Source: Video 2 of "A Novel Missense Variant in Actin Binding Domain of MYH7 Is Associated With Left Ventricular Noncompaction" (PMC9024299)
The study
The authors study MYH7, a gene encoding a cardiac myosin heavy chain, in a family with left ventricular non-compaction, a disorder of the heart wall. They also use zebrafish, targeting MYH7 by injecting Cas9 protein with a guide RNA against exon 18 into one-cell embryos; controls receive a scrambled guide RNA.

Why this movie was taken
It is part of the live imaging of hearts in injected larvae. It shows one MYH7 knockout larva, in a single panel with no control alongside. The larva appears to be from the Tg(actb2:hyper3) line, whose transgenesis marker is GFP driven by the cmlc2 promoter; the green signal marks the heart. The rest of the body is seen dimly, with dark eyes and pigment. The exact age is not stated for this movie (the paper images this line at 3, 4 and 5 days post-fertilization). Frame interval and scale are not given, and no clock or scale bar is visible.

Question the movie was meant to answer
What are the shape and beating of the heart, and the blood flow, in a larva with MYH7 targeted?

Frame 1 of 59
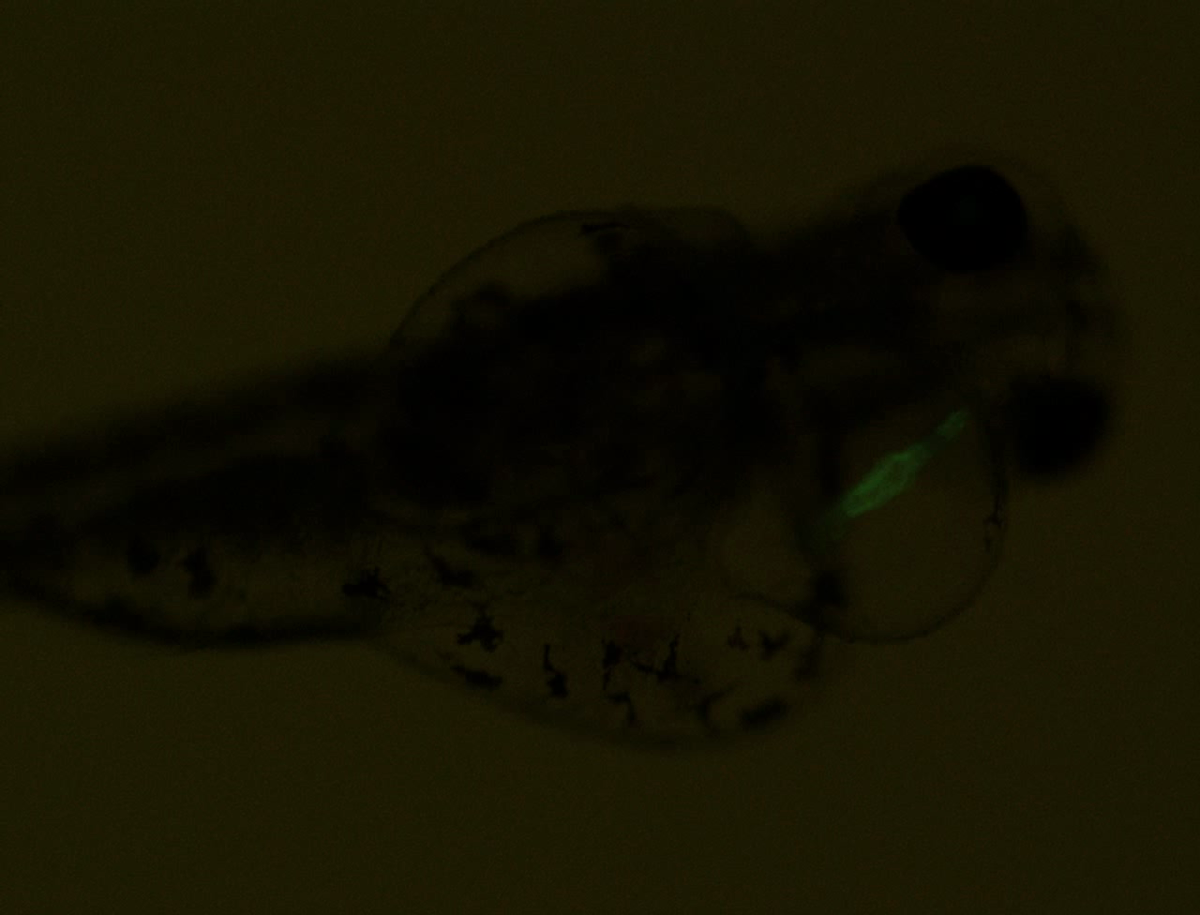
The zebrafish larval heart is a two-chambered muscular pump. Blood enters the atrium at the venous pole beside the yolk, passes through the atrioventricular canal to the ventricle, and leaves by the outflow tract toward the head. Each beat depends on myosin heavy chains pulling on actin in cardiomyocyte sarcomeres. Cutting MYH7 at exon 18 should deplete one of these motors, so the movie asks whether the heart still takes shape, contracts and moves blood. The cmlc2 promoter drives GFP in cardiomyocytes, so the signal outlines heart muscle but does not report myosin levels or force.

This heart is already abnormal. In wild-type larvae of these ages it is looped, with the chambers lying side by side; here the myocardium is a thin, nearly straight cord. Its bright stretch carries a rounded swelling and narrows to an arm toward the head. On the yolk side it passes into a much dimmer sleeve, about as broad as the bright stretch it joins. By position, the dim sleeve is probably a thin-walled atrium and the bright stretch mostly ventricle, but no chamber marker confirms this. The cord crosses a hugely distended, clear pericardial sac, and another thin-walled clear bulge beside the trunk suggests wider edema. Fluid retention fits poor cardiac output, and the swelling sac may itself stretch the heart, so failed looping and secondary stretching cannot be separated here. Without a control alongside, the link to MYH7 rests on the study's comparisons. One frame cannot show beating or flow.

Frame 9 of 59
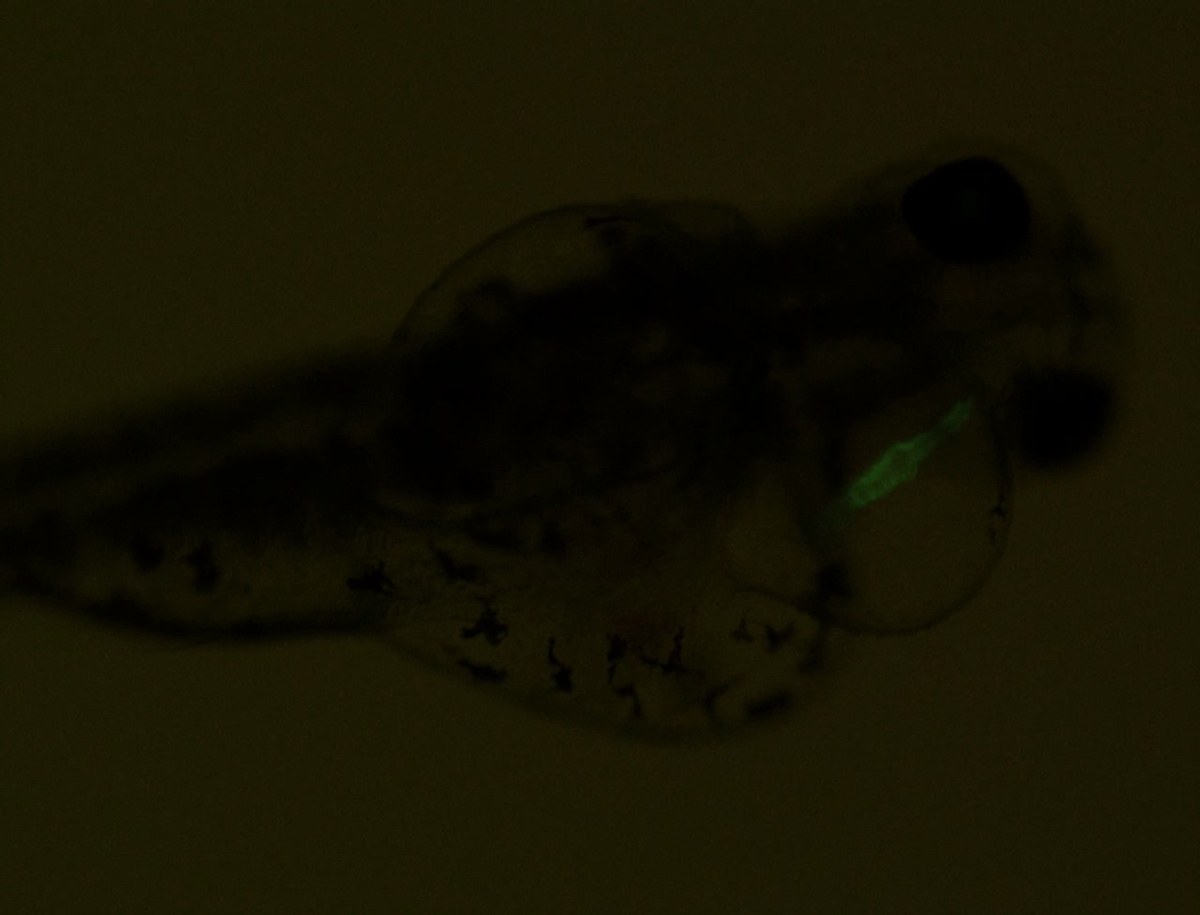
The heart is beating. After the larva's slow drift is allowed for, the bright tube swings between the body wall and the cavity of the pericardial sac, changing side almost every frame from frame 3 to frame 6 and less clearly afterward. The swing spans about 14% of the swelling's width, while the sac wall and the pigment cells around it stay still, so this motion belongs to the cardiomyocytes. The end of the bright stretch nearest the yolk also changes calibre: it narrows by about 15% from frame 4 to frame 5 and reopens by frame 6. The stroke is nonetheless small, because the tube mostly bows from side to side and no chamber collapses.

The GFP is brighter along the edges of the swelling than in its centre, so the "cord" is probably a narrow hollow tube, with muscle around a small lumen. So narrow a lumen could eject little blood even when the wall contracts, and too few motors in the sarcomeres would weaken each squeeze further. No moving blood is discernible, though such dim imaging could hide it. The beat changes so fast relative to the frames that the camera barely samples it, and with no frame interval it has no rate.

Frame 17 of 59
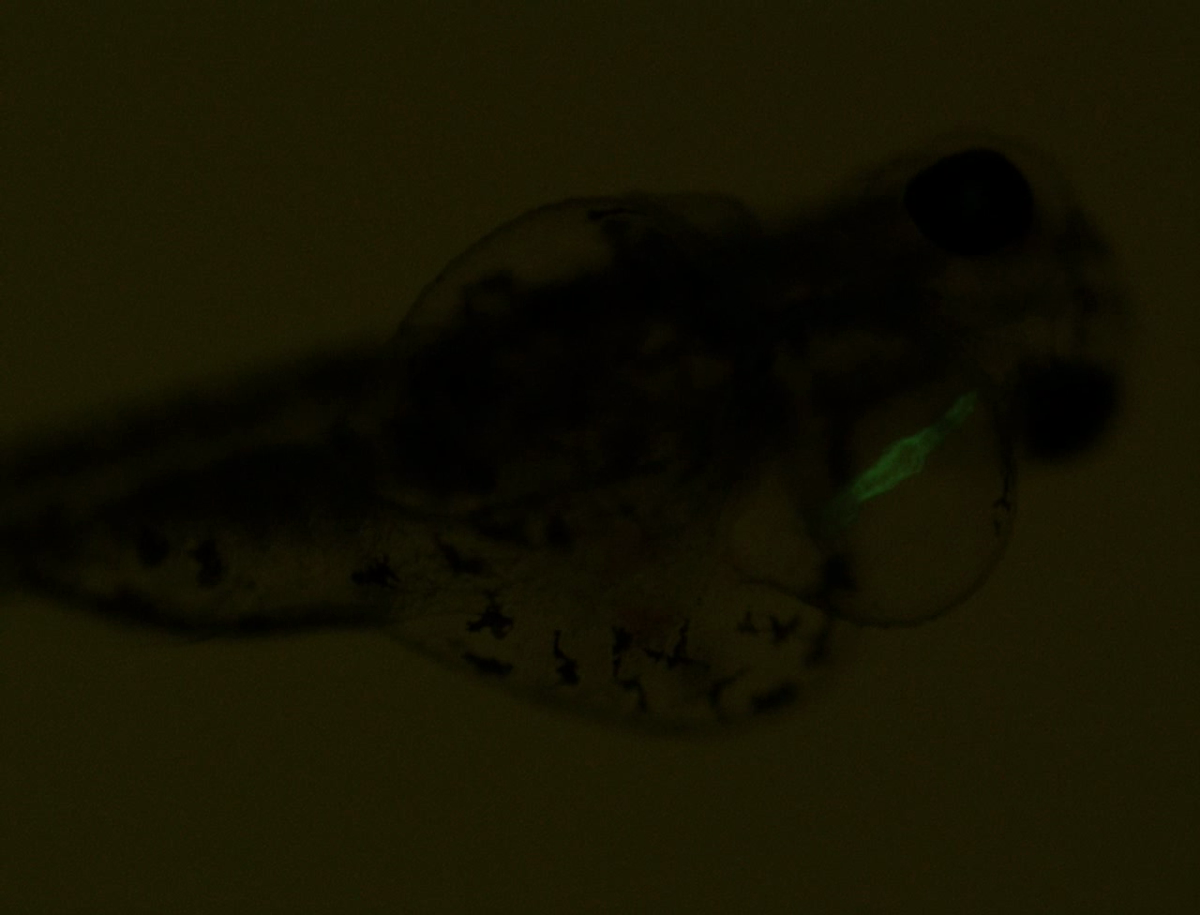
The heart keeps beating, and the whole bright tube takes part. It swings alternately toward the body wall and toward the sac cavity, most clearly from frame 11 to frame 14. The yolk-side end of the bright stretch is broad when the tube lies toward the body wall and slim when it bows into the sac; it narrows by about 20% from frame 13 to frame 14 and reopens by frame 15. Over this interval the stretch just beyond the swelling, toward the head, tends to widen as the yolk-side end narrows. That is what a little fluid pushed along the tube would do, although a tube rolling as it swings could give the same outline. The arm toward the head swings with the rest but barely changes width.

These cardiomyocytes therefore still couple excitation to sarcomere shortening. Zebrafish hearts carry several cardiac myosins: vmhcl is the proposed MYH7 homologue, vmhc predominates in the embryonic ventricle and amhc in the atrium (PMC8783688). A remaining myosin could drive this weak beat, and mosaic editing in an injected larva could also leave working cells. Chamber identity is not certain here. The apparent quiet at frames 15 to 17 need not mean weaker beats, since frames taken near mid-stroke would look alike. No moving blood is visible, so useful ejection remains undemonstrated.

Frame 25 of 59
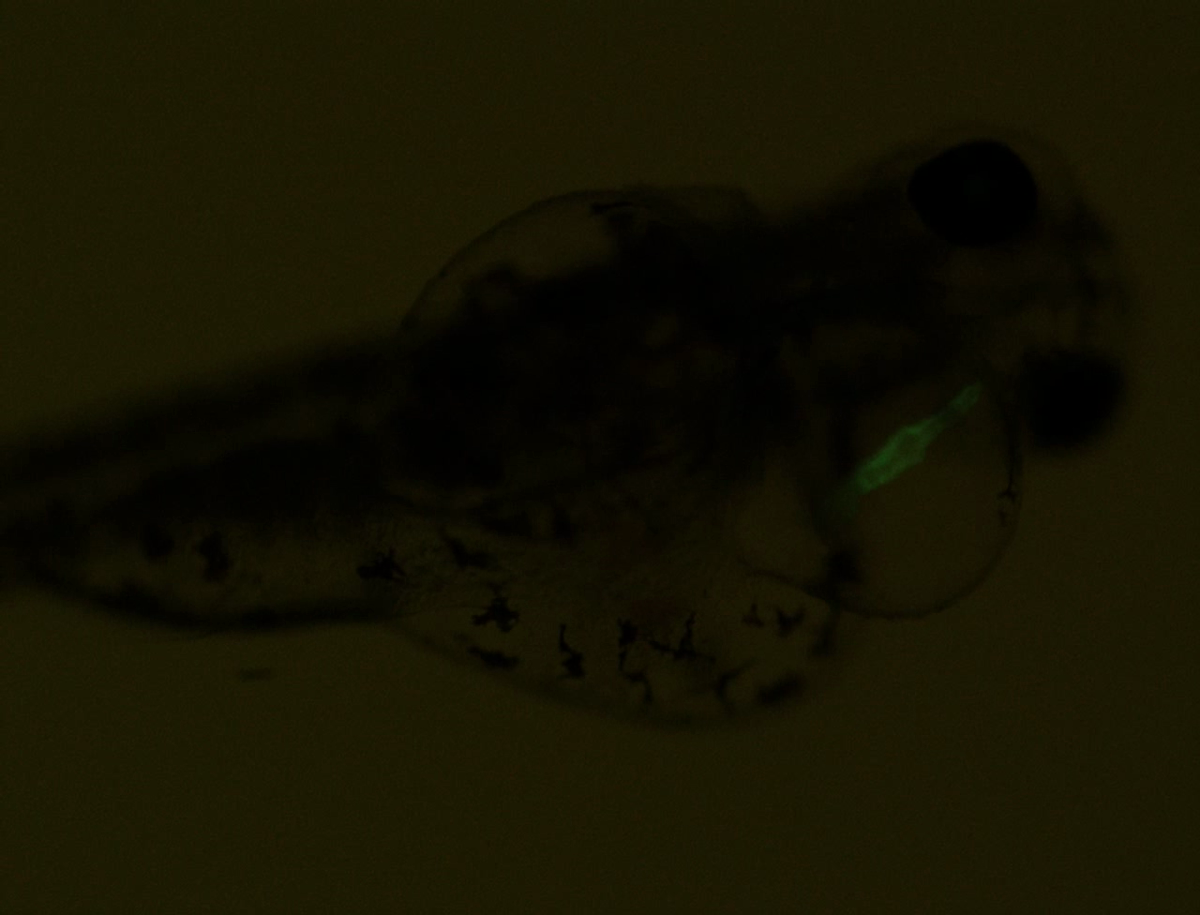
The beat continues with the same pattern. From frame 18 to frame 20 the tube swings strongly from side to side; the yolk-side end of the bright stretch narrows by about 19% between frames 18 and 19, then partly reopens, while the swelling stands out as a separate bulge. Cardiomyocytes shorten and relax again, so the narrowing is not a permanent collapse of the wall. The sac wall holds its shape and position relative to the body, which argues against drift or refocusing.

From about frame 22 to frame 24 the swings almost vanish, as they did around frames 15 and 16. Such regular fading is what a steady beat looks like when it is sampled just faster than twice per cycle: the frames slip gradually through the cycle until they fall near mid-stroke. It therefore does not show the heart pausing.

The arm toward the head stays thin while it moves with the tube. If the bright stretch is mostly ventricle, its muscle is weak but not silent, and the arm may be outflow-side muscle drawn out by stretching. GFP marks both chambers and cannot settle this. No blood can be seen moving, and the sac remains distended, so these contractions have no demonstrated pumping effect.

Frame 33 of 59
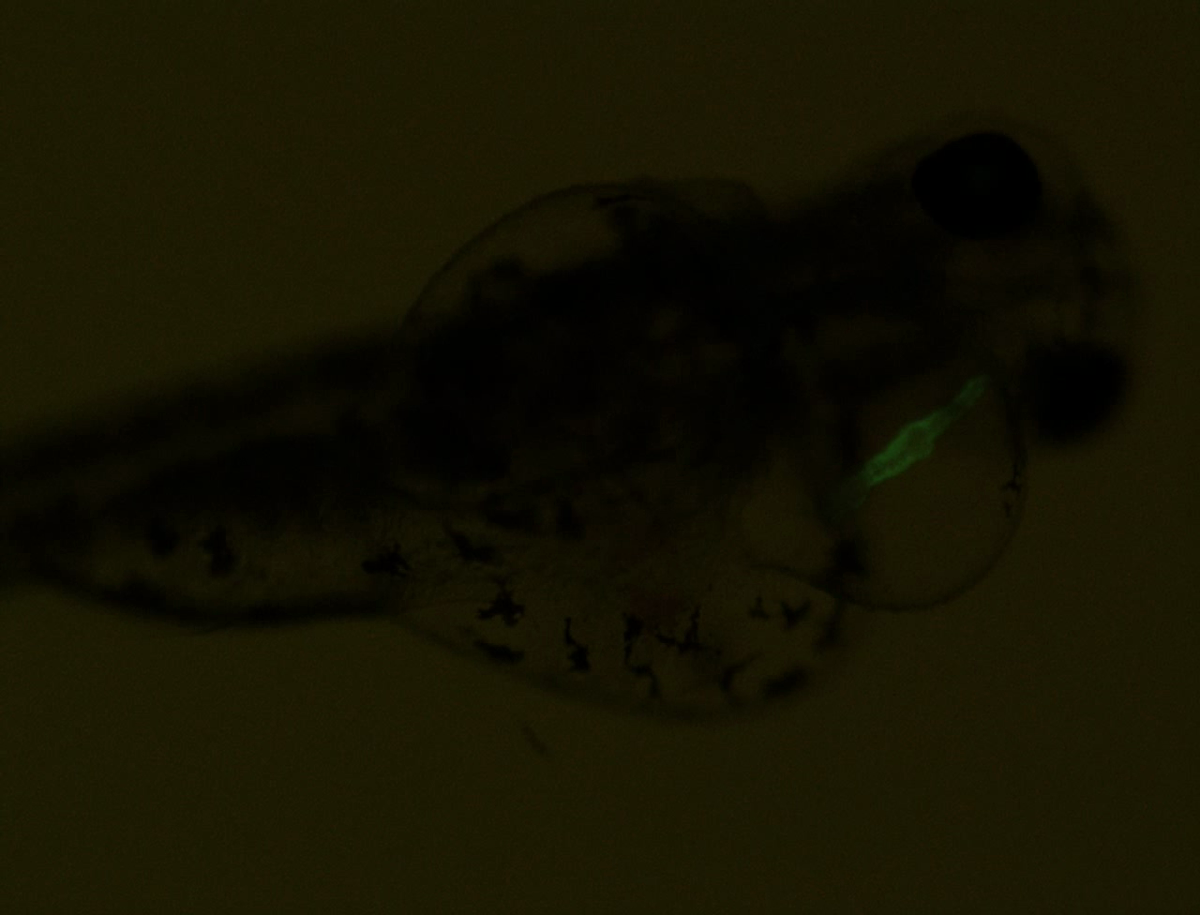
The heart goes on beating weakly, with its two parts changing calibre in nearly opposite directions. At frames 26 and 28 the yolk-side end of the bright stretch is slim and the swelling stands out as wide; at frames 27 and 29 the end is fuller and the swelling narrower. After a quieter run around frames 29 to 31, the yolk-side end broadens at frame 32 and slims again at frame 33. The tube swings sideways in step with these changes, and the tissue around it does not. Over this interval the relation is consistent enough to suggest that a small volume shifts along the lumen with each stroke, but rolling of the tube could mimic it.

The arm toward the head moves with the tube but changes calibre little, and the swelling never empties. If the muscle has too few working motors, calcium-triggered activation could still produce such feeble movements without enough wall tension to eject blood; poor excitation or mechanical stretching could look similar. The pericardial sac remains distended, and no moving blood is discernible.

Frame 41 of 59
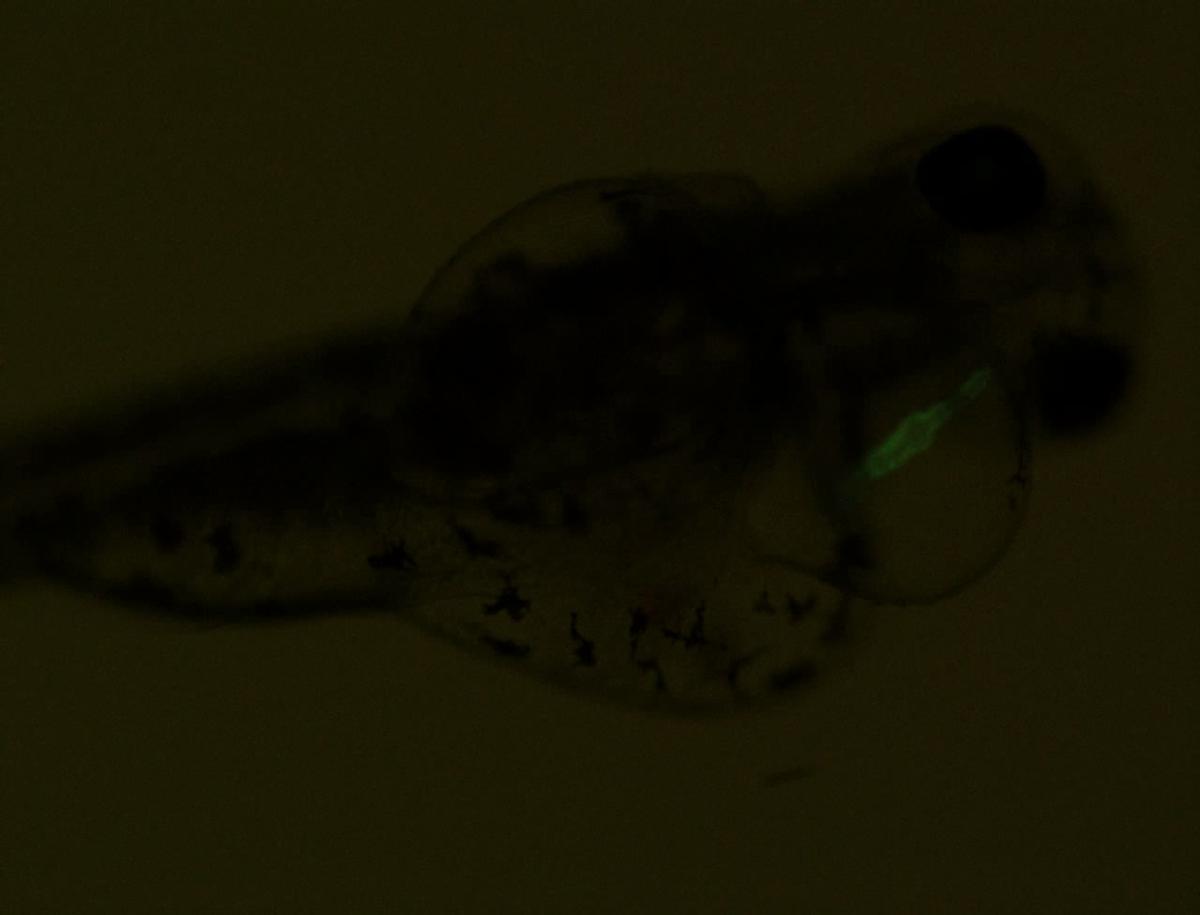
The inflow-side muscle makes one of its strongest strokes here. The yolk-side end of the bright stretch narrows by about 18% from frame 34 to frame 35 and springs open to its widest at frame 36, while the whole tube bows into the sac cavity and swings back. Shorter alternations follow, and the pattern flattens around frames 37 to 40 as the frames again slip toward mid-stroke. The sac wall stays put, so whole-body drift does not explain this.

The re-widening probably reflects cardiomyocytes relaxing, with elastic recoil or a little venous filling reopening the tube. The middle swelling keeps its open centre but is slightly wider at frame 35, when its neighbour is slim, and narrower at frame 36, when its neighbour is broad. Such a reciprocal change would fit a little fluid sloshing between the two, though only by about a twentieth of the swelling's width, and no blood is seen to pass. The arm toward the head stays narrow and moves with the tube. No flow is discernible.

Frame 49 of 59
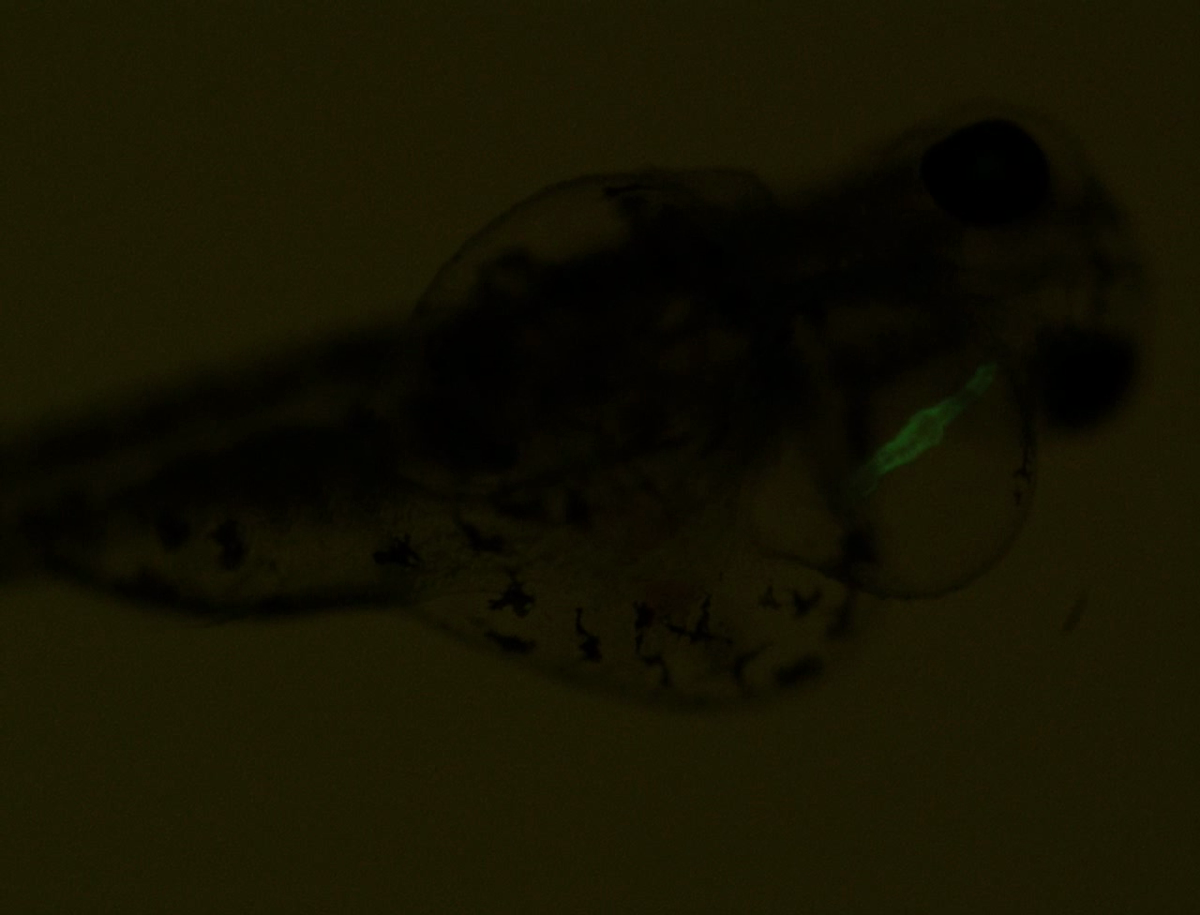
The heart keeps its rhythm, and the interval ends in another strong narrowing. The tube swings from side to side at frames 42 and 43, looks quieter around frames 44 to 46, and swings again from frame 47. The yolk-side end of the bright stretch narrows by about 20% between frames 48 and 49, much as it did at frames 19 and 35, so probably the same stretch of wall is shortening around its lumen each time. The faint tip beyond it is the thin-walled sleeve that leads to the venous pole; it shows at other times too, so it does not mean that the tube lengthens.

The middle swelling does not visibly fill as its neighbour narrows at frame 49, and the arm toward the head stays thin, so this stroke gives no sign of blood being passed forward. The pericardial sac remains distended. In other work, zebrafish embryos live for 4 to 5 days without active circulation (PMC7554775), probably because enough oxygen diffuses into so small a body, which could explain how this larva persists with such a feeble heart.

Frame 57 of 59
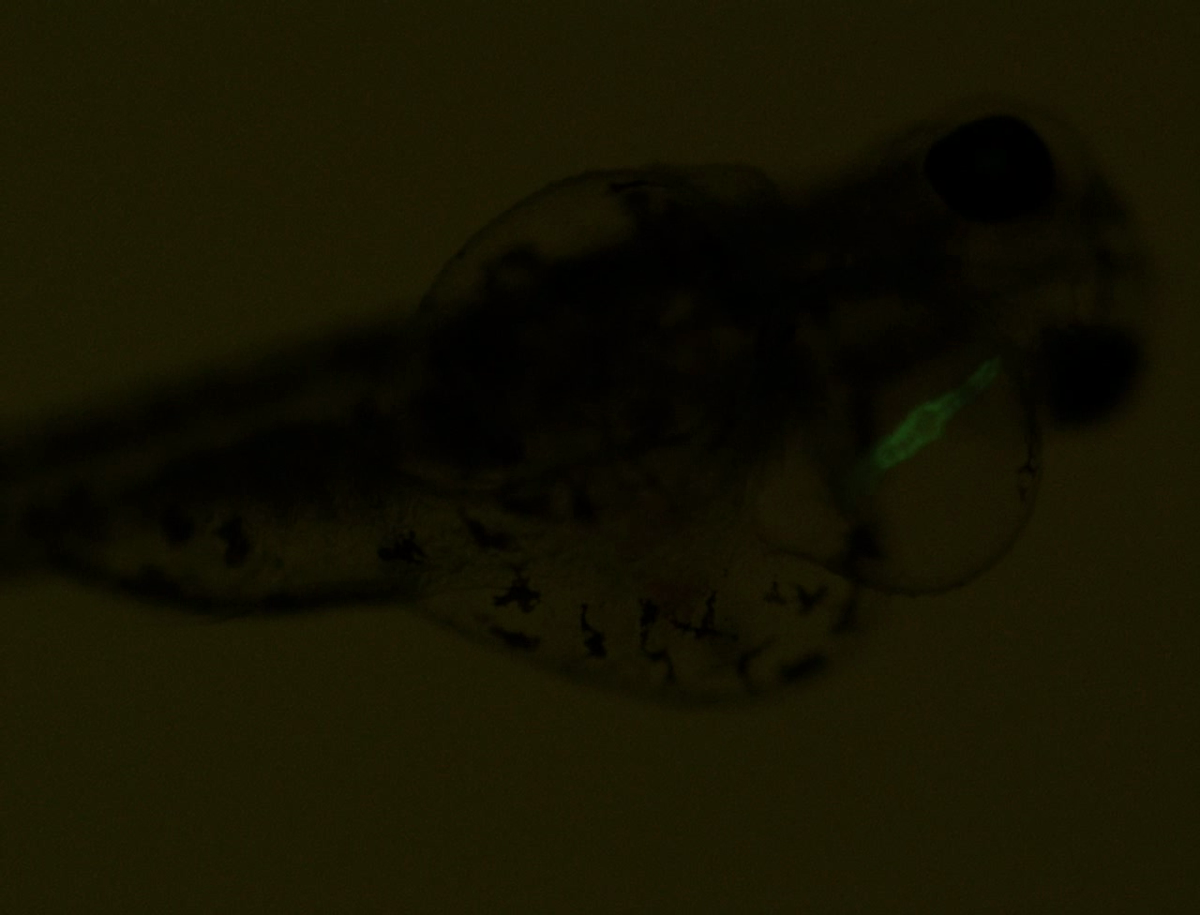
The inflow-side cardiomyocytes relax, shorten and relax again. The yolk-side end of the bright stretch reopens at frame 50, slims by about a tenth at frame 56 and is broad again at frame 57, while the tube goes on swinging sideways, with a quieter spell around frames 52 and 53.

The stretch just beyond the swelling, toward the head, changes more here than the yolk-side end does: it is slim at frames 50 and 52 and wide at frames 51 and 53. Across the movie so far, this stretch and the swelling tend to widen when the yolk-side end is slim. This weak reciprocal rhythm could be two parts of the tube contracting in turn, or fluid shifting between them. Rolling of the tube could do the same, so it does not establish two-chamber pumping.

Across the movie, this larva keeps a thin, unlooped heart that beats regularly but feebly in a distended pericardial sac. The muscle is clearly active, yet no blood flow is discernible. Weak motor function would fit. In zebrafish, vmhc and vmhcl mutants have an enlarged ventricle (PMC8783688), so this narrow tube is not simply that picture; stretching or loss of filling may have altered it. Attributing it to MYH7 still needs the control larvae.

